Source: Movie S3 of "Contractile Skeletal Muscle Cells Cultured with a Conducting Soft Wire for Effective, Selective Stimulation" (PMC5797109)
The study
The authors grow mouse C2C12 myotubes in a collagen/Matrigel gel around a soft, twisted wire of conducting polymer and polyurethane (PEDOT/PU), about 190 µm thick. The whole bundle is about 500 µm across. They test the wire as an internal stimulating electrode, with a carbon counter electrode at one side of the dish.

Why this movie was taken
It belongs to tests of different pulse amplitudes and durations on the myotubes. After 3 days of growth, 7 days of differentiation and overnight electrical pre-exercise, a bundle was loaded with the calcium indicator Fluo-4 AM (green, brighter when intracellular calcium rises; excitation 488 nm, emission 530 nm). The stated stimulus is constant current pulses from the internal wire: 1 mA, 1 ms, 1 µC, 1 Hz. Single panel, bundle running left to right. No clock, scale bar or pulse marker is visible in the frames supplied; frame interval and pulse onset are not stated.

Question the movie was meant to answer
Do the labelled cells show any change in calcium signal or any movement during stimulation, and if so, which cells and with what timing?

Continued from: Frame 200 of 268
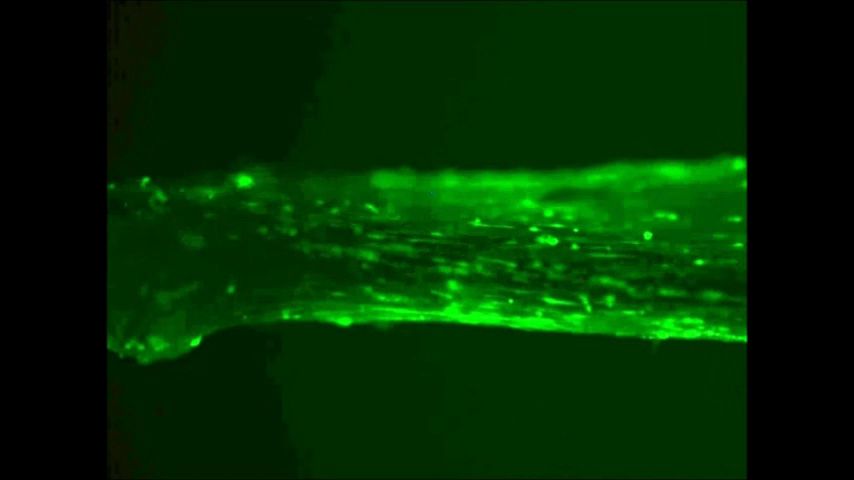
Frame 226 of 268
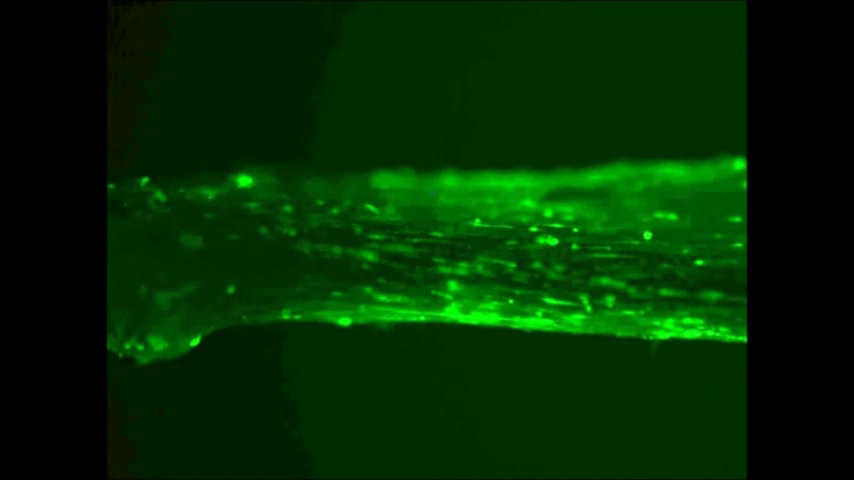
The margin myotubes complete their recovery and rest, with no new calcium release by frame 226. Fluo-4 along both margins and in the sheet just inside the upper one fades by a few percent more, mostly by about frame 204, and is then nearly level. The ring-shaped cell and its round neighbours fade slightly too, so a little bleaching may add to the end of SERCA uptake.

Cells at the narrow end finish a small remaining outward slide and then hold their spacing, so the bundle is relaxed and no twitch has begun.

A strict 36-frame schedule counted from 180 called for a full response near 216, and it did not appear. Either a response was missed, the rhythm slowed, or the movie gained extra frames while the fifth response stayed at its peak. Earlier rests lasted about 28 frames from the clear fall to the next strong response. On that count the present rest, which began near 200, is not yet too long, and a release near 229 would fit.

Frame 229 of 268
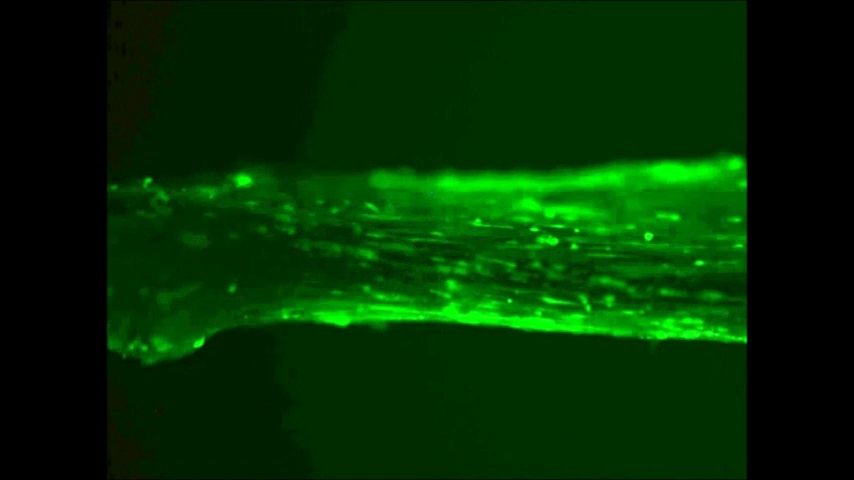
The margin myotubes fire a strong sixth shared calcium transient, and the bundle twitches with it. Fluo-4 is unchanged from 226 to 228, then jumps at 229 along both margins, in the sheet just inside the upper one and, by a smaller amount, between the axial streaks. The ring-shaped cell brightens less than the tissue around it, so the usual myotubes are releasing calcium. At the narrow end, cells on both edges shift inward along the axis, several times farther than the ring-shaped cell, as expected if myosin is shortening the tissue.

The spacing since the rise at 180 is about 49 frames instead of 36 to 37. The extra 12 or so match the unusually long plateau after 180, while the rest since the fall at 200 lasted about 29 frames, as in earlier cycles. A repeated peak picture would explain both and leave the rhythm intact. A spontaneous rhythm that restarts only after full relaxation would also fit, whereas a fixed pulse clock with a truly longer plateau would have shortened the rest. The strong response argues against fatigue.

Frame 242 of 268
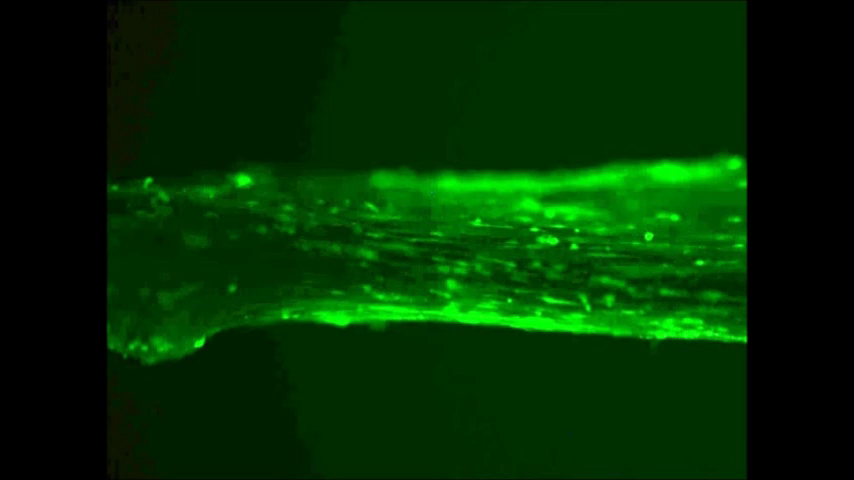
The margin myotubes hold the response that began at frame 229. Fluo-4 along both margins, in the sheet just inside the upper one and in the deeper streaks stays within a few percent of its peak through 242, and cells at the narrow end stay fully shifted inward, so neither calcium clearance nor relaxation has visibly begun. The ring-shaped cell also keeps its shifted position and its brightness.

In the first four transients both calcium signal and length were clearly recovering within about eight to twelve frames of the rise. Here, as after 180, they stay unchanged for longer, and they do so together. Two such plateaus could mean that the myotubes have begun to release calcium for longer, with SERCA holding level against it. The simpler reading is that the movie again repeats its peak picture, since muscle length would not be expected to stay exactly constant during a twitch.

The decay will help to decide: after a repeated picture it should have the ordinary two-step shape, whereas a slowed pump should stretch it.

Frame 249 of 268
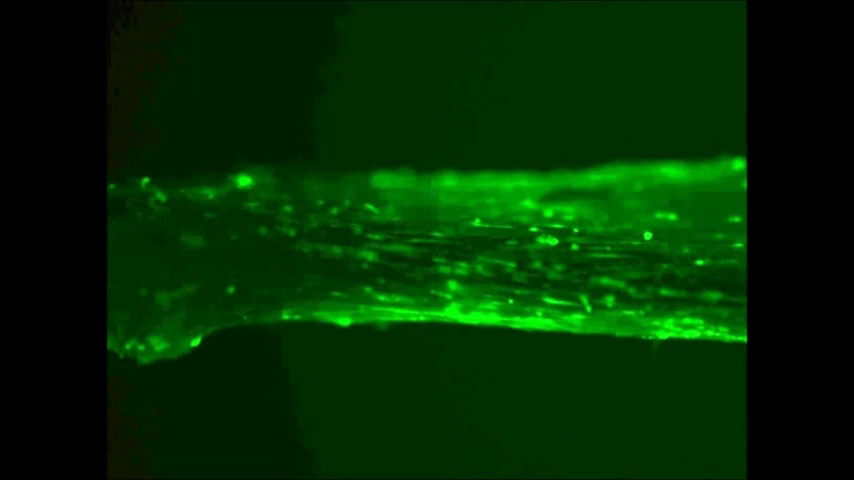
The margin myotubes show most of their recovery from the release at frame 229, in calcium and in length. Fluo-4 eases at 245 and drops sharply by 249 along both margins, in the sheet just inside the upper one and between the axial streaks. The ring-shaped cell and its round neighbours change much less, so calcium clearance by the responding cells, with SERCA the likely main pump, still fits better than bleaching or lamp dimming.

Cells at the narrow end slide outward along the axis in the same two steps, mostly farther than the ring-shaped cell, so the tissue relaxes as its calcium signal falls.

The decay has the ordinary two-step shape of the earlier transients and comes about 20 frames after the rise, just as at 180 and 200. Normal decay after an identical added plateau favours a repeated peak picture, so neither plateau gives reliable kinetics. If the rest again lasts 28 to 29 frames, the next release would come near frame 278; a strict 36-frame count from 229 would put it near 265.

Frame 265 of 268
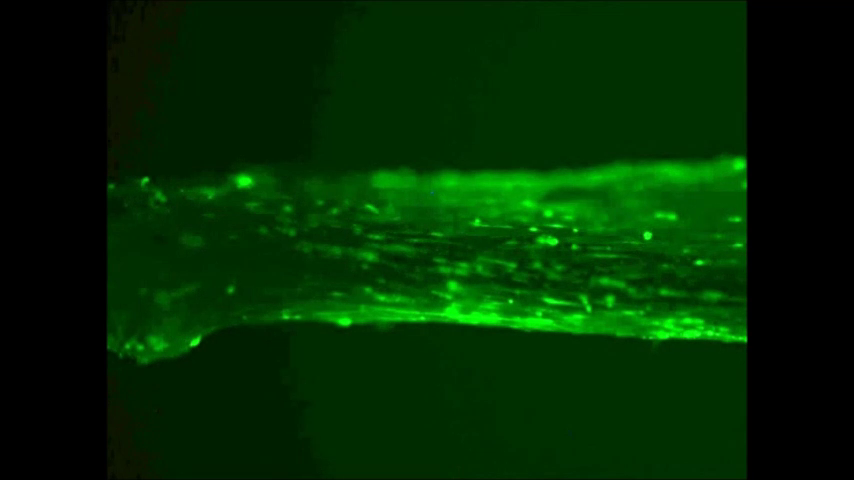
The margin myotubes are at rest, with no new calcium release by frame 265. Fluo-4 along the upper margin and in the sheet just inside it fades slightly after 249, then stays nearly level, and the lower margin follows. This small tail fits the last of the clearance from the release at 229, with SERCA uptake probably balancing leak again. Across the movie, resting signal has also slipped by several percent in most regions, round cells included, so slow bleaching or dye loss contributes.

Cells at the narrow end keep their positions apart from a last slight outward slide, so the bundle stays relaxed and no twitch has begun.

The release that a strict 36-frame count put near 265 is not evident. The rest since 249 has lasted only 16 frames, however, against 28 to 29 in earlier cycles, so this quiet is ordinary. The first five responses, 36 to 37 frames apart when full, remain the best evidence for pacing, and the longer gap to the sixth is most simply uneven video timing. Pulse times would be needed to be sure.

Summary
This bundle behaves as a small engineered muscle. Depolarized myotubes are expected to release calcium from the sarcoplasmic reticulum, which lets myosin pull on actin until SERCA recovers the calcium. Fluo-4 shows the calcium step here; voltage, SERCA and myosin activity are inferred.

Myotubes along both margins, and in the sheet inside the upper one, brightened together by roughly 20–40% at frames 30, 66, 103, 139, 180 and 229. Each rise was followed by a fall and a quiet phase. Long axial streaks in the core brightened with them, while most round cells gained less than the tissue around them, which argues against lamp changes. Cells on both edges of the narrow end moved inward with all six rises, by about 2% of the bundle's width, and back outward afterwards. Frame 1 was bright with cells already shifted inward, and its fall at frame 2 fits the same rhythm, so it probably shows the end of an earlier response. Responses stayed about equally strong. Resting signal slipped by several percent, round cells included, probably from bleaching or dye loss.

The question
Yes for calcium and movement. The margin myotubes and some core myotubes respond together and the tissue twitches in the same picture updates; round cells do not visibly take part.

The first five full responses (frames 34, 70, 107, 143 and 180) are 36 to 37 frames apart, and successive onsets slip steadily against the picture updates, as a regular clock would give. The sixth comes 49 frames after the fifth. The fifth and sixth plateaus are each about 12 frames longer than before, with calcium and length both holding, while the rests between responses stay at 28 to 29 frames. Repeated peak pictures explain this best.

Without frame times or pulse marks, 1 Hz following and causation by the wire remain unproven in this movie. In the study's selective-stimulation movie (S4), one bundle lies still while its neighbour twitches in a regular train, and bundles are quiet between trains, which makes spontaneous rhythm less likely. In other C2C12 cultures a few myotubes contract spontaneously, yet 1 Hz pulses synchronize most [PMC3534077].

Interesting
The bundle seems to relax slightly before Fluo-4 finishes falling (frames 38 and 74). Fluo-3, a related high-affinity dye, outlasts the free calcium pulse in frog fibres [PMC5030304]. But Fluo-4 also runs slightly ahead of shortening on most rises, so a non-linear or saturating signal could explain both, and my confidence is low. Fast raw imaging with a low-affinity dye and a force sensor would test this.

The margins gain most light, yet a deep core streak gains about a third, almost the same proportion. The dim core may therefore hold active myotubes that are fewer, deeper or hidden by the opaque wire, rather than silent ones. Optical sections, a caffeine challenge and sarcomeric myosin staining would separate these.

Shortening is concentrated at the narrow end: edge cells there move most, mid-bundle cells barely move along the axis, and cells toward the thick end shift slightly the same way. Local strength, stiffness or anchoring could cause this; strain maps with myosin staining would tell. Timestamped recordings with pulse markers, changed pulse rates, and tetrodotoxin or pulse-off controls would settle whether the longer plateaus are real.

